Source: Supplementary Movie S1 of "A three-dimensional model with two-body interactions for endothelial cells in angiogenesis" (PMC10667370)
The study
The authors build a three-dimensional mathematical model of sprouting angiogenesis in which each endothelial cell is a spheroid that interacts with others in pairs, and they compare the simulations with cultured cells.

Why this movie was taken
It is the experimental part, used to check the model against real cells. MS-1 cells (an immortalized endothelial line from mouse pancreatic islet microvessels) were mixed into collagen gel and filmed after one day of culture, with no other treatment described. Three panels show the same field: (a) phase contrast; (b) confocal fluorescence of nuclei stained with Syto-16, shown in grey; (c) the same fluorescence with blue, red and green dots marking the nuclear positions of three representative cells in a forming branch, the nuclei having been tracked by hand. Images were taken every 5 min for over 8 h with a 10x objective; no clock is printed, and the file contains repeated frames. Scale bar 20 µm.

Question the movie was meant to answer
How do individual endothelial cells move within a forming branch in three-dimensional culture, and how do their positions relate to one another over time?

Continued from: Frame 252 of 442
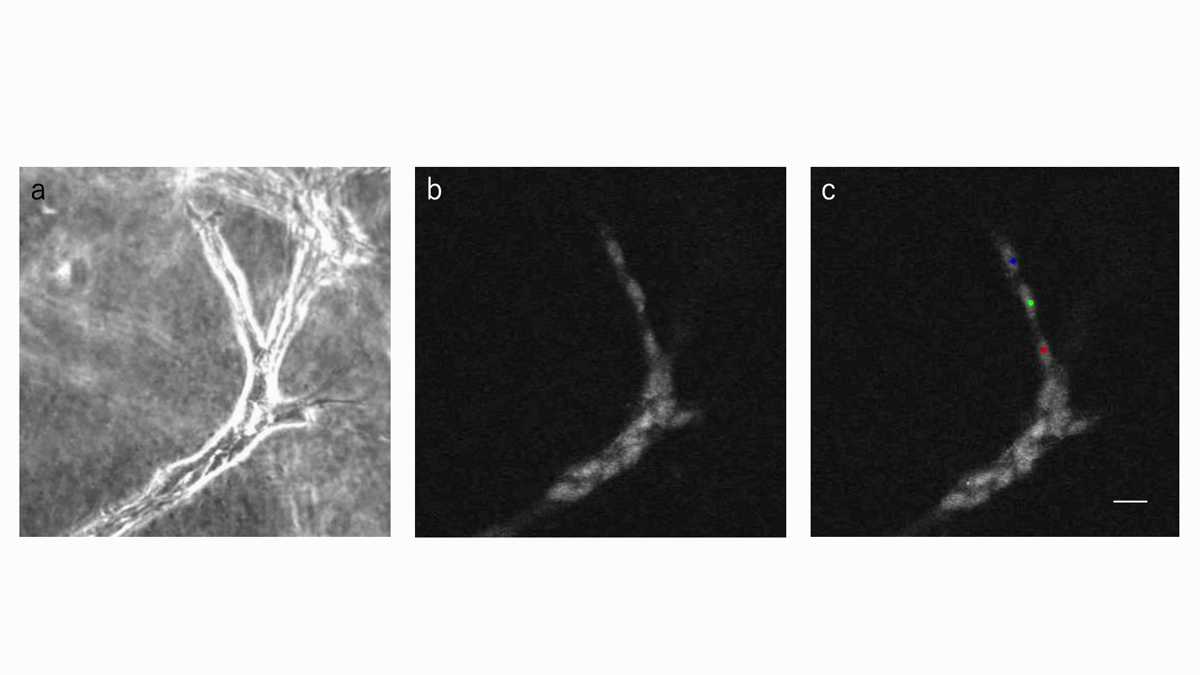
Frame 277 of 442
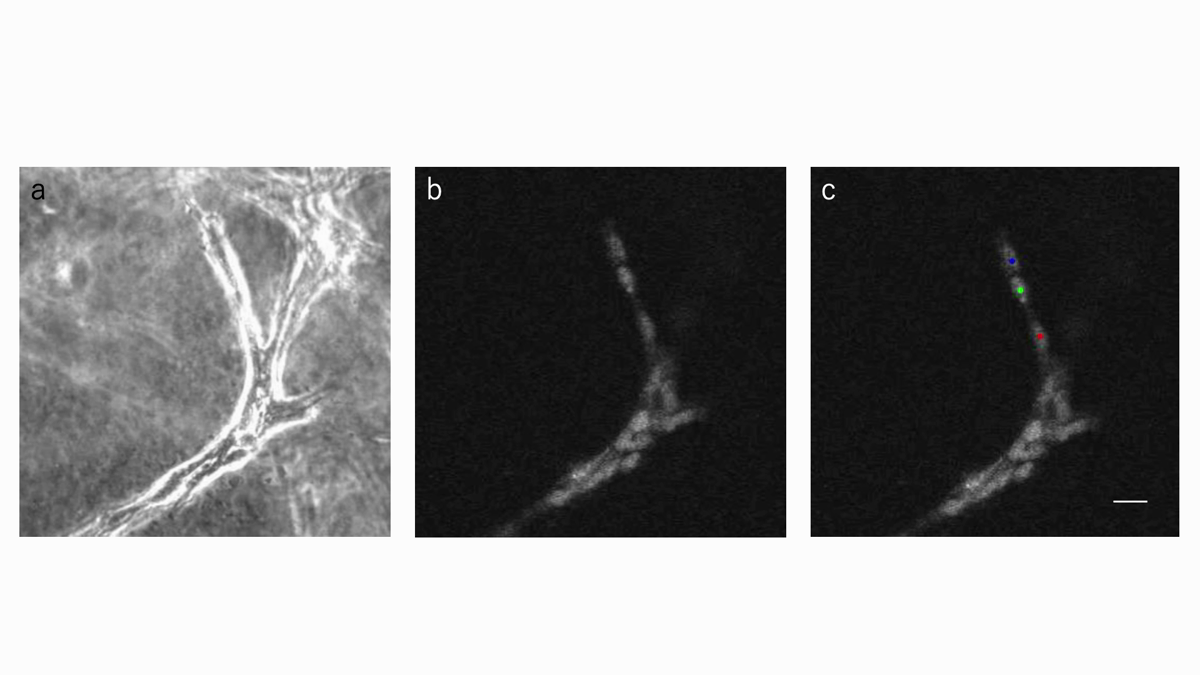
The two followers move tipward again, but in sequence. The second cell's nucleus advances about 9 µm in the first half, closing to roughly 18 µm behind the leader, then holds. Its run begins as a joint surge: leader and second jump forward 5 and 8 µm in one imaging step, then slip back together before the second recovers and the leader returns to where it started. The third initially slips a few micrometres back, stretching the rear gap to nearly 40 µm, then advances about 10 µm and restores it to 29 µm. That delay fits a follower crawling into vacated space or being drawn forward through a stretched contact; its initial backward slip argues against rigid towing. The second cell's return also makes its preceding retreat look like one phase of a back-and-forth cycle.

In the flank branch, the long upper process withdraws by roughly 10–15 µm. The nucleus in its Syto-16-filled arm moves a few micrometres closer to the stalk without the arm lengthening, and the dim gap between them closes, so the cell body is still withdrawing. Nuclear signal at the stalk junction parts around a dark gap, so cells are probably rearranging there; nuclear staining cannot show whether that gap is cytoplasm or lumen. The main tip gains no clear length.

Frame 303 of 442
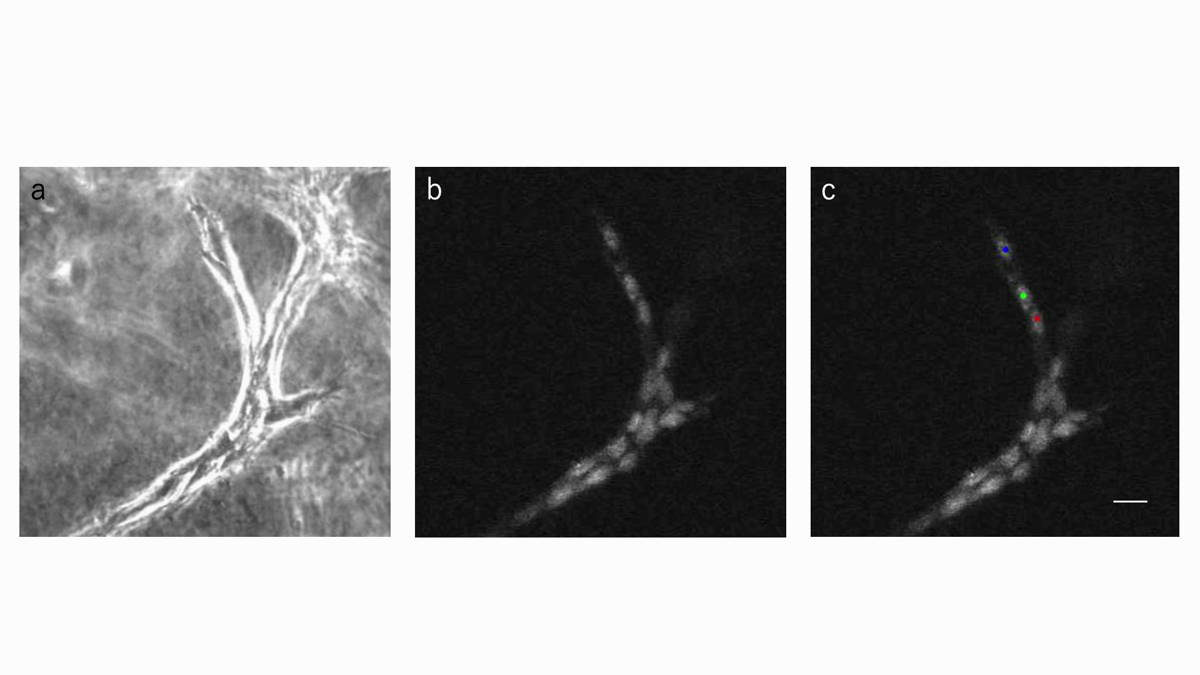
The third cell, not the leader, now closes the file: its nucleus advances about 11 µm tipward, mainly in the second half, leaving the stalk junction behind. The second cell edges forward, slides back roughly 10 µm, then recovers a few micrometres as the third approaches, while the leader gains about 7 µm. The front gap widens from 18 to 29 µm and the rear gap shrinks from 30 to 17 µm. The second cell's reversal again fits back-and-forth crawling. Its late recovery could be a push from behind, but is too small to prove one.

Faint Syto-16 signal reaches farther past the leading nucleus, though the tip gains no clear length, so the leader is probably moving its body into its existing process.

In the flank branch, the broad fluorescent arm becomes a compact nucleus near the root with a thin process ahead, suggesting the cell body is drawing back while its protrusion stays out. The dark gap at the junction narrows, more consistent with shifting nuclei than with a stable lumen.

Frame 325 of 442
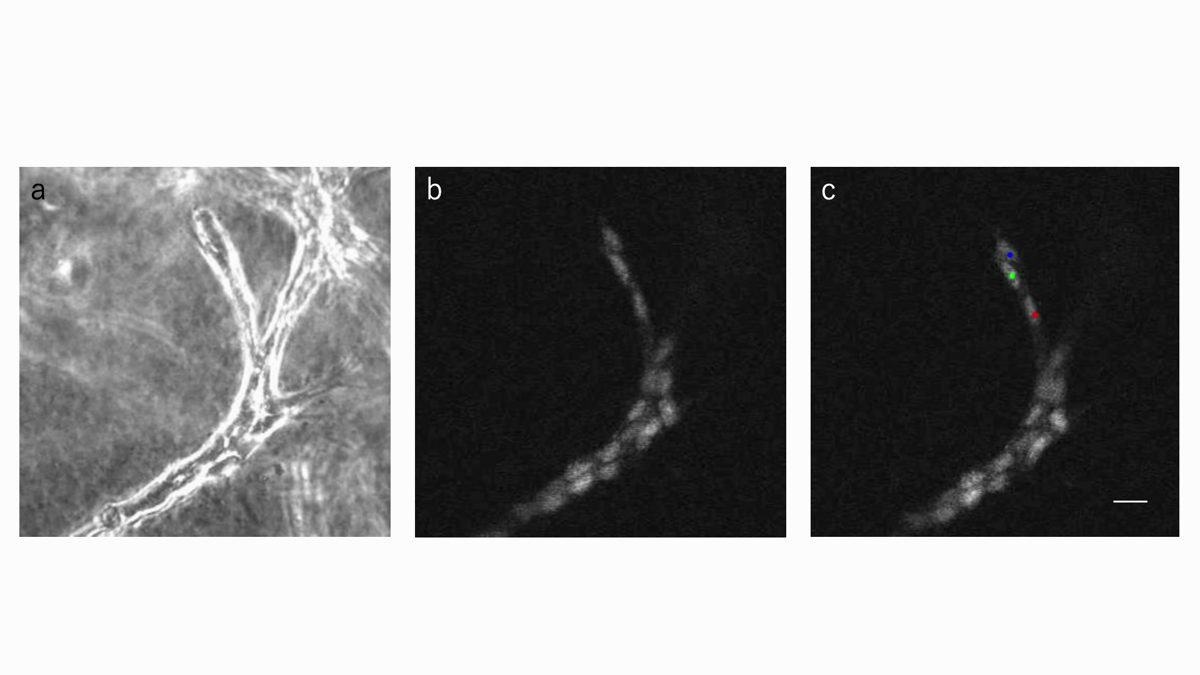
The second cell leaves the third and closes on the leader, so the near-contact at the rear did not turn into joint movement. Its nucleus travels about 13 µm tipward at a fairly steady pace, while the third gains only 2–3 µm and the leader drifts back about 4 µm late in the interval. The front gap shrinks from 29 to 13 µm and the rear gap widens from 17 to about 27 µm. A push from the third may have helped start this run, but much of it comes after they separate, favouring crawling by the second cell or pull from the leader.

The leading cell withdraws its pointed front by several micrometres into a smooth, rounded end, mostly late, probably as tip adhesions release while its body shifts back.

The flank cell retreats further: its Syto-16-filled arm is lost into the stalk, leaving a compact nucleus at the stalk's edge. Wispy strands remain ahead, possibly retraction fibres or collagen aligned by traction. This second invasion site is therefore faltering.

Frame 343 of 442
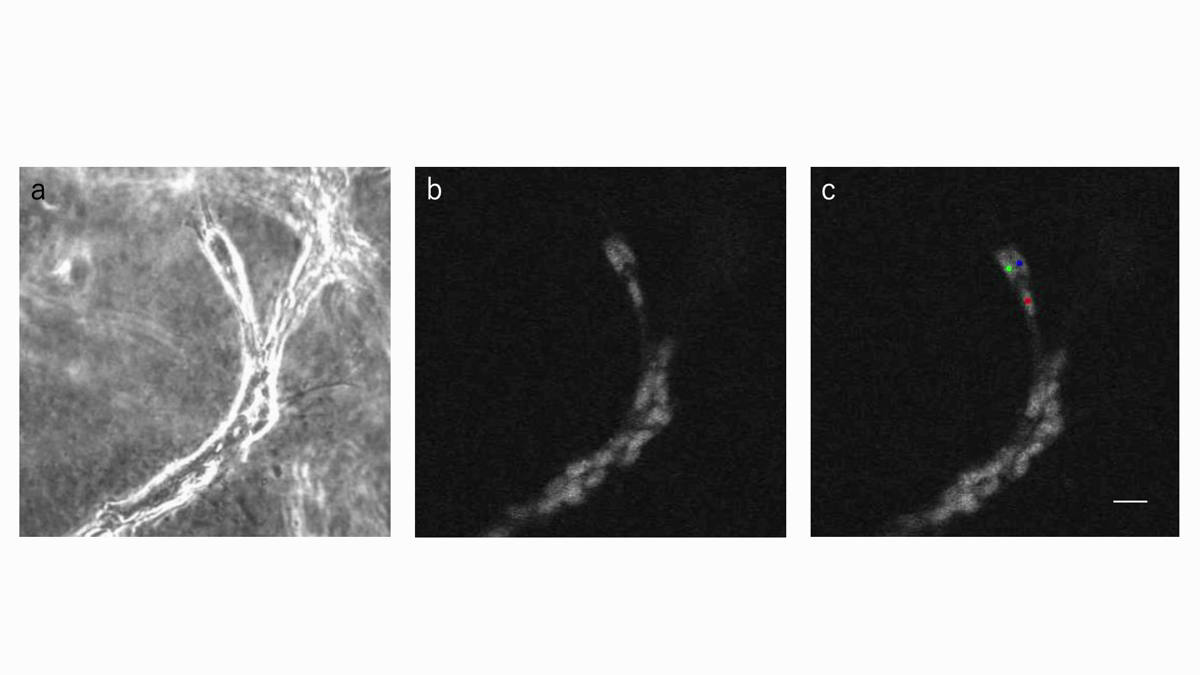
The leader and second cell now come abreast at the tip, the closest the leader has come to losing its front position. The leader's nucleus shifts back and sideways by about 7 µm as the second edges roughly 5 µm tipward beside it, mostly late in the interval, leaving them about 7 µm apart across the branch. The third gains about 9 µm, cutting the gap behind the second from 26 to about 22 µm. The tip cells have probably loosened their hold on collagen, letting the leader slip back while followers keep crawling. No overtaking is complete.

The branch front supports this: its rounded end first becomes pointed, then the body withdraws by more than 10 µm, leaving fine strands ahead that are probably retraction fibres. Behind it, the front swells around the paired nuclei.

The flank process has also given up most of its ground: its broad base draws into the stalk, leaving one thin strand. A compact, bright nucleus still stands out at the stalk's outer edge beside that strand, so the cell that had gone farthest has probably rejoined the stalk border rather than been lost among the other nuclei.

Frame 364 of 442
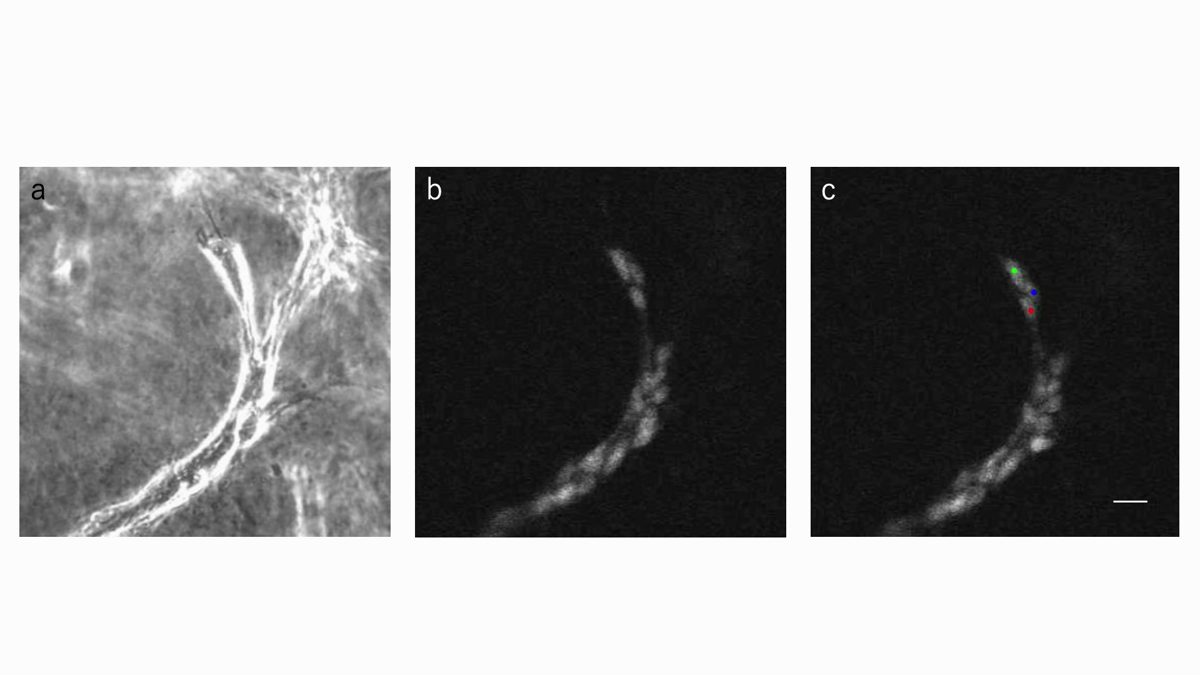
The original leader has lost the front position: the cell that began second is now nearest the tip. It gained rank by retreating less, not by invading farther. The former leader's nucleus slides about 18 µm stalkward, passing its neighbour in the first half, briefly recovering, then falling back further. The new front nucleus edges forward, then drifts back to a net loss of 2–3 µm, and the third loses about 6 µm, leaving gaps of roughly 17 and 11 µm. Front position here therefore depends on which cell keeps its hold while others retreat, though a nucleus moving within a long cell body could give the same track.

The branch front withdraws a further 6–8 µm and becomes broad and blunt, so the exchange accompanies retraction rather than invasion. Fine strands remain ahead, and faint Syto-16 signal there favours cell-derived retraction fibres.

A bright, compact nucleus persists at the stalk's outer edge, and the side process splays at its base without lengthening, so the flank cell probably stays there, ready to re-enter its old path, though crowding keeps its identity uncertain.

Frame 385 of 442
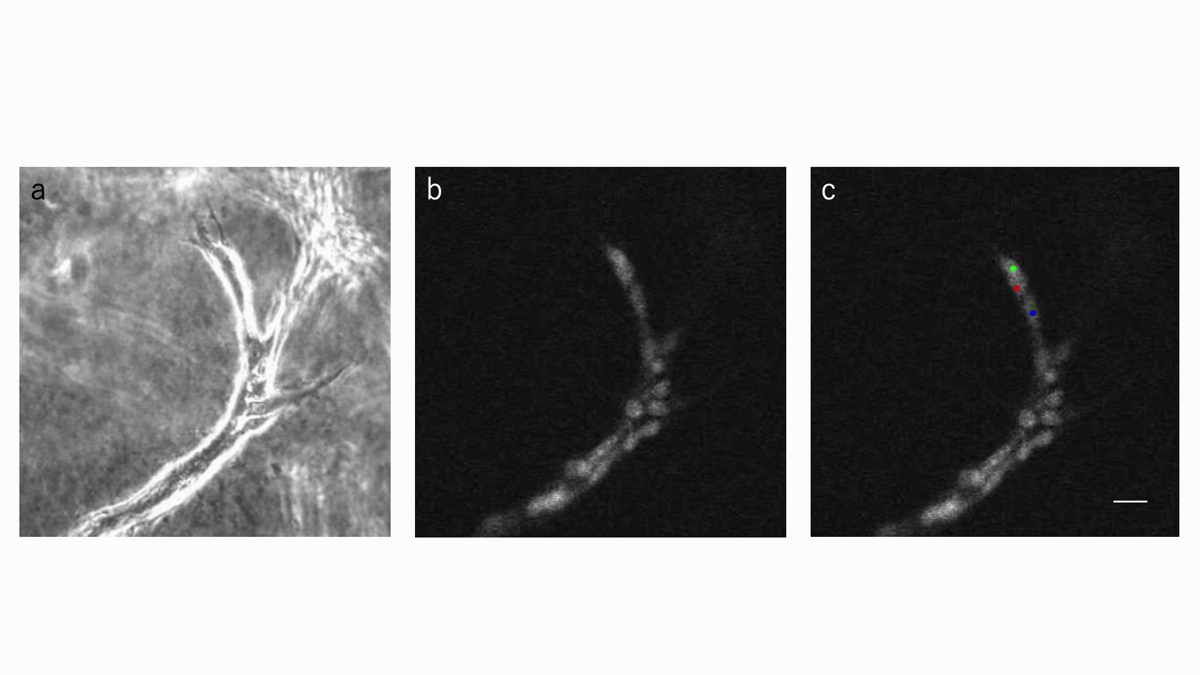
The former leader has now dropped to the rear: the cell that began third overtakes it, so the order from the tip is second, third, first. The third cell's nucleus climbs about 15 µm tipward as the former leader's slides back about 11 µm. They come abreast early, cross before the midpoint and keep separating, while the front nucleus slips back about 5 µm and recovers, leaving gaps of about 12 and 17 µm. Most of the third cell's climb falls in a single imaging step, out of a moment when the two nuclei formed one merged Syto-16 mass, so the exchange rests on the hand tracking. Opposing travel again favours individual crawling or nuclear shuttling over towing. The front narrows from blunt to more pointed without clear net extension, so its retraction has paused.

The flank process regrows, thickening and lengthening by perhaps 15 µm, with faint Syto-16 signal along it; invasion there is recurrent. At the widening Y-junction, fluorescence also forks farther into the neighbouring strand, where a stalk cell is probably extending, while the stalk nuclei become rounder and more separate, suggesting local loosening or a shift in focus.

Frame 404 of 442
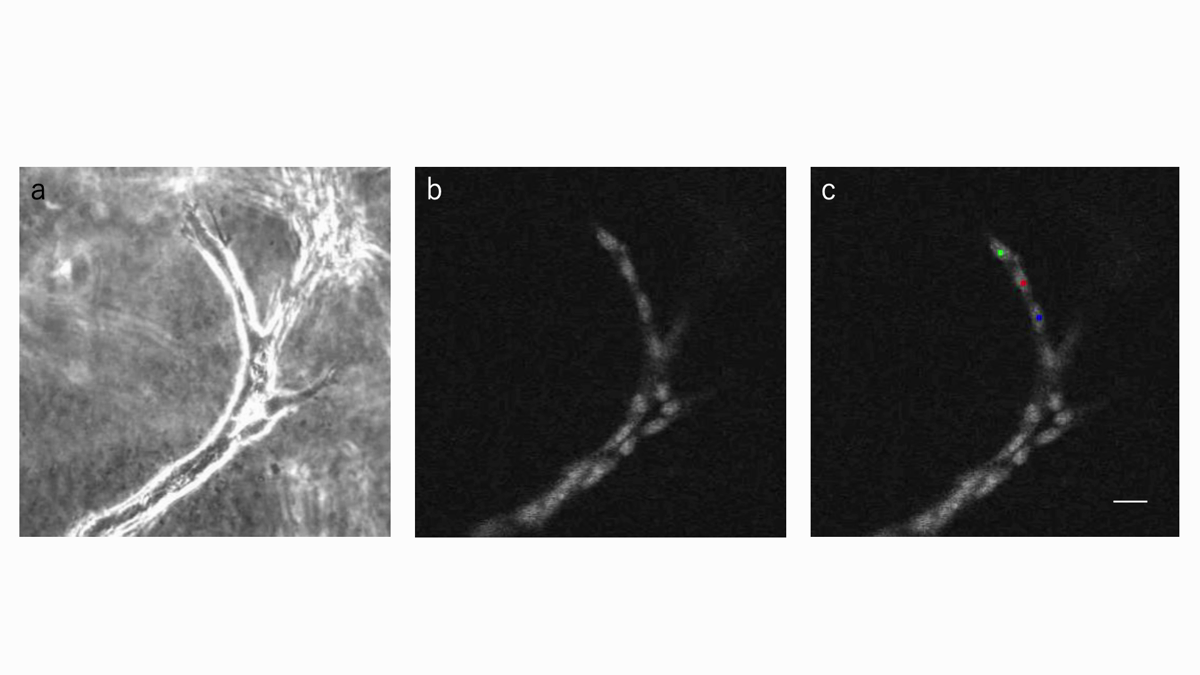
The branch is advancing again, led by its new front cell, so retraction was a phase rather than a permanent collapse. The cell that began second moves about 12 µm tipward at a fairly steady pace. The pointed end lengthens by roughly 10 µm along the fine strands left by the earlier withdrawal, probably because the cell has regained grip on these retraction fibres or aligned collagen. Here nucleus and front move together, by similar distances.

The cells behind do not follow equally. The third gains only 1–3 µm, while the former leader slides back and then partly recovers, ending about 4 µm nearer the stalk. Gaps even out to about 22 µm each and the new order holds, again consistent with repulsion or individual crawling.

At the Y-junction, faint Syto-16 signal reaches farther along the neighbouring strand, supporting an extending stalk cell. The flank process shortens by nearly 10 µm. At its base the stalk nuclei spread into a ring of four around a dark gap; the upper ones stay rounded while the lowest lengthen along the stalk edge. The loosening there has therefore persisted, but nuclear staining cannot show whether the gap is cytoplasm, matrix or a lumen.

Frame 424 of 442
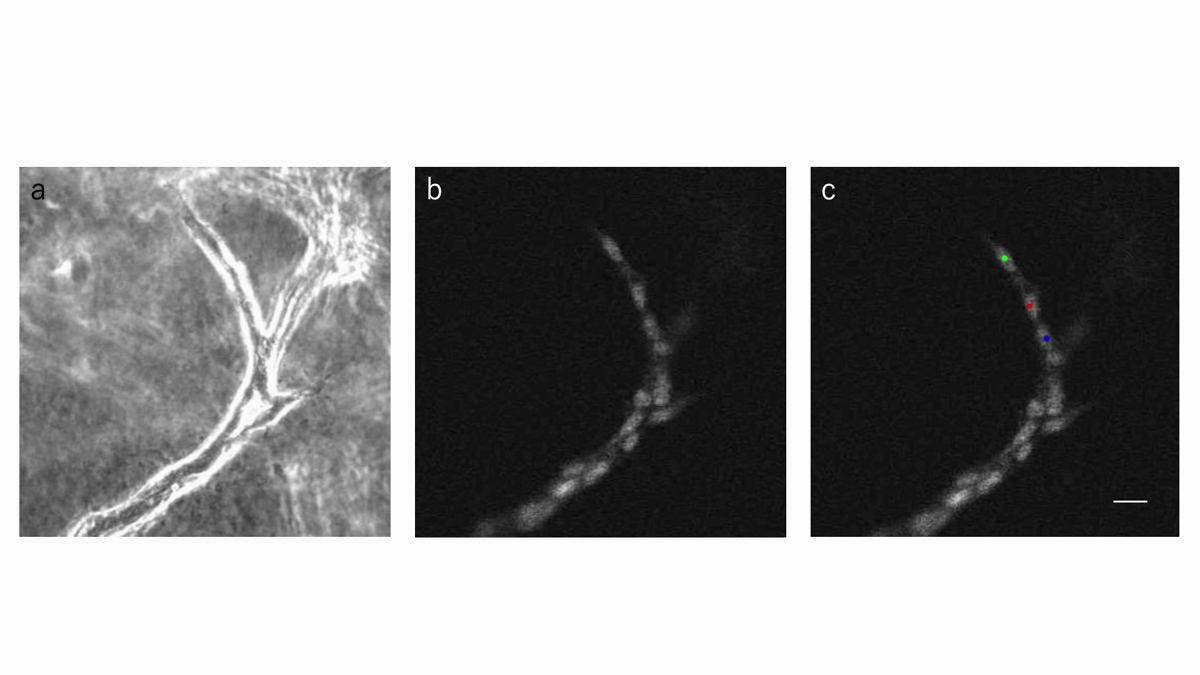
The two rear tracked cells now retreat almost as a unit, the clearest sign so far of coupled motion. Both nuclei slide about 14 µm stalkward, but not simultaneously: the former leader starts, briefly widening the gap ahead of it, then the third follows and restores about 22 µm spacing. This back-to-front sequence fits tension passed through a stretched cell-cell contact, though independent crawling into vacated space could look the same.

The front cell resists: its nucleus stays nearly still, then slips back about 4 µm, so its gap to the third opens to about 33 µm. Its front narrows to a fine, slightly longer process with fading Syto-16 signal, probably anchored in collagen while the body stops advancing.

Meanwhile, Syto-16 signal fills the previously dim stalk segment below the Y-junction, so stalk cells are probably moving tipward to meet the retreating pair. Fluorescence in the neighbouring strand weakens at its base, making a sustained extension there less certain, and the flank process shortens again as its base draws into a sharper wedge.

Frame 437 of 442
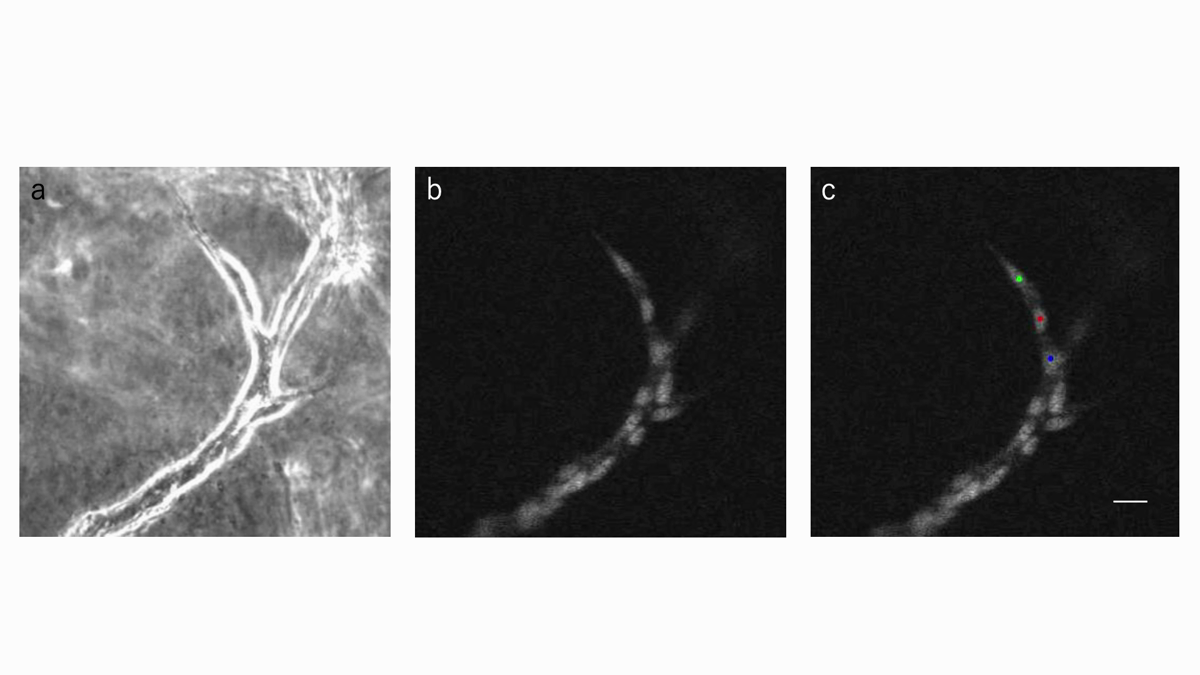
All three tracked cells now retreat together, so the coupling seen in the rear pair has spread to the whole file. The front cell, which had held its ground, travels farthest: its nucleus slides about 15 µm stalkward, against roughly 10 µm for the third and 12 µm for the former leader, now at the Y-junction. It covers this in two imaging steps, about 10 min, or nearly 90 µm/h, at the fast end of its movements in this record. The front gap shrinks from about 32 to 27 µm while the rear gap changes little. This fits a stretched front cell losing grip on collagen and recoiling toward cells already moving back, though a shared reversal of crawling could look the same. The order holds.

The nuclear record then ends: the Syto-16 panels hold their last image while phase contrast continues, so the stop in nuclear movement is not biological.

The thicker body at the tip withdraws by about 20 µm, continuing late in the interval, and leaves a long fine strand, probably a retraction fibre still anchored in collagen. The advance by the new front cell was therefore temporary.

